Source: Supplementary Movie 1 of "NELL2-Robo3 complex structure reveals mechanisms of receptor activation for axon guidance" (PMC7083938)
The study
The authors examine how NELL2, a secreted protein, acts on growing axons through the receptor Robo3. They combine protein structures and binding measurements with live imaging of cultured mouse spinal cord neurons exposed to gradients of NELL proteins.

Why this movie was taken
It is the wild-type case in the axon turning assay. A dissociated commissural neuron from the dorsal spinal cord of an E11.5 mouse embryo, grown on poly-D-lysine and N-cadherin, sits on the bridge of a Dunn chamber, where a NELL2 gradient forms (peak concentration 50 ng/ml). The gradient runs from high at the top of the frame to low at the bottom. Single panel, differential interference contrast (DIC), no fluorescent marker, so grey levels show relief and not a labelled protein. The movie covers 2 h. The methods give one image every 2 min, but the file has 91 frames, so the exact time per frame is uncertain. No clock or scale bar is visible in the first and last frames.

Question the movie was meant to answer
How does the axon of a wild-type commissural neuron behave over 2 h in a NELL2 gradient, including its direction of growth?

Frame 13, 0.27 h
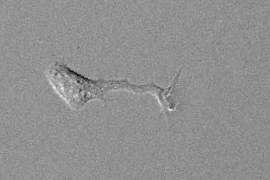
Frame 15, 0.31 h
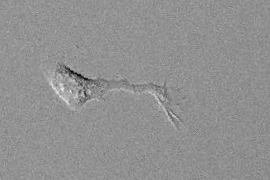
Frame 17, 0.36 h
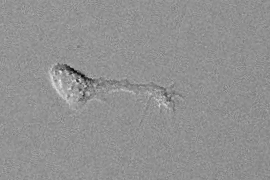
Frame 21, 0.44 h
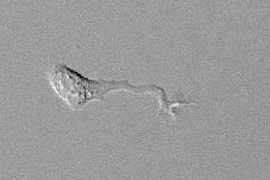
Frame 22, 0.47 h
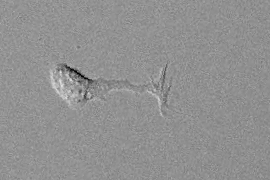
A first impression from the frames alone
The lasting turn reuses the hinge of earlier failed hooks. Seen: the hooks near 0.11-0.16, 0.44 and 0.84 h and the permanent bend from about 1.00 h all begin at nearly the same place on the shaft. The shaft between this place and the soma hardly changes direction in 2 h. The turn is therefore not a gradual curving of the axon. The distal piece swings repeatedly on one hinge until a swing holds. Known: axon shafts can be pinned by point adhesions, and growth cone pulling can then bend them at the pin. Inference: a stable adhesion, or the end of the stiff microtubule bundle, sits at the hinge. NELL2-Robo3 may decide which swing is captured, while the hinge decides where the turn happens. A local substrate feature is the main alternative.

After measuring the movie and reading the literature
Axon turn forms where its tip had stalled
In one nerve cell, the tip of the growing fibre lingers in one place and swings about its base for about an hour, and the lasting bend later lies near that same base because the fibre behind it hardly moves.

This concerns one wild-type axon in one movie. Its early hooks and its lasting bend share roughly one site, but a special hinge is neither shown nor needed. The decisive tests, labelling adhesions and microtubules and tracing more wild-type cells, cannot be run here.

The strongest measurement against comes first. I counted six down-gradient episodes in frames 1-44 from the growth cone's heading. A ridge tracer puts all six within 5 px (1.6 um) of the final bend, but it favours that direction. A neutral edge-energy tracer agrees in only three of six; in the others it lies 12-14 px nearer the soma, where it tends to cut corners. As a tie-break I followed each shaft edge to where it leaves its own straight line. The upper edge leaves at 166 px early and 165 late, the lower at 159 and 163, though only 16-17 of 44 early frames were usable. I therefore hold that the sites agree to a few micrometres, no better.

The bend does not follow the tip (slopes 0.08 and -0.03), and the shaft behind it changes direction by about one degree between halves. A still debris speck excludes drift after frame 11.

The turn is not wholly new at 1 h. A bend of 38 degrees is traced in frames 1-15, the growth cone then scatters, and the final heading of 39 degrees resembles the early 45.

My explanation is that the growth cone lingers and swings about its own neck. Strong movement begins at the bend, and the moving region advances only from 164 to 168 px before jumping to 177. The neck is then left as a bend in a shaft that moves little sideways. What is seen is position and movement; that adhesion holds the shaft is inferred.

One prediction failed. During a second linger, frames 49-80, no second fixed bend appeared; the outer bend scatters over 31 px in frames 76-91. The growth cone had not clearly moved on, so this is a weak refutation, but it lowers my confidence to 65%.

The single Robo3-null cell holds two fixed bends. One forms near where its growth cone seemed to pause by eye; my tracker could not confirm the pause. It shows no series of hooks, so the full pattern repeats in none of one. Whether NELL2 selects the swing is untested.

The paper measures only the change in angle of the distal 10 um between 0 and 2 h, and its turning figures show end points or mean angles. The nearest paper opened describes axons held by substrate friction, without turning. This is a modest single-cell case of known behaviour.

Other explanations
1. Discrete special anchor at this spot (first reader), about 10%. For: lateral SD has a minimum of 0.7 px at x=156 in frames 46-91, and no comparable bend was fixed at the second linger. Against: SD is as low (0.6) at x=124-132; no label. Needed test (adhesion label or laser cut) cannot be run.
2. End of the stiff microtubule bundle: would coincide with the neck, so not separable from the best reading. Needs EB3 or tubulin; cannot be run.
3. Local substrate feature that holds the growth cone, about 15%. For: the linger over 44 frames. Against: no visible debris or relief at the site; coating is invisible in DIC.
4. Site agreement exaggerated by tracer bias, about 10%. For: 3 of 6 episodes disagree with the neutral tracer. Against: edge onsets agree early and late, and the bend is plain by eye.
5. NELL2-Robo3 selects the swing that is kept: untested with one cell; compatible with any of these.

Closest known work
Nearest opened: PMC5544698. Same: substrate adhesions act as friction on the axon, forward movement falls away from the growth cone, and the array near the cell body is stationary. Different: lengthwise motion in chick sensory and Aplysia neurons, no turning or bend site. Left as new: only the single-cell description that early swings and a later lasting bend share roughly one site. PMC7083938 (opened): same cell, end points only. PMC6275320 (opened): force and adhesion gradients decide growth or stall. PMC6225807 (opened): growth cone turning model; no match for pivot, neck, anchor, axon shaft or pause. PMC6080949 (opened) and PMC4380419 (opened): gradient turning; no fixed hinge in the passages read. PMC12321894 and PMC5478281: openings only, axon undulation and shaft tension. Ten searches of open papers are not proof of absence.

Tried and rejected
Drift as cause of fixity: speck static from about frame 11. Brightness jumps removed. Bend moving with the tip: slopes 0.08 and -0.03. First mutant trace started off the axon; redone after correcting 10 px vertical and 8.5 px horizontal drift. WT tip extent and mutant shaft-end tracker: unreliable, not used as support. A bend dependent on Robo3: fixed bends are present in the one Robo3-/- cell. 'A second bend forms at the second linger': not found.

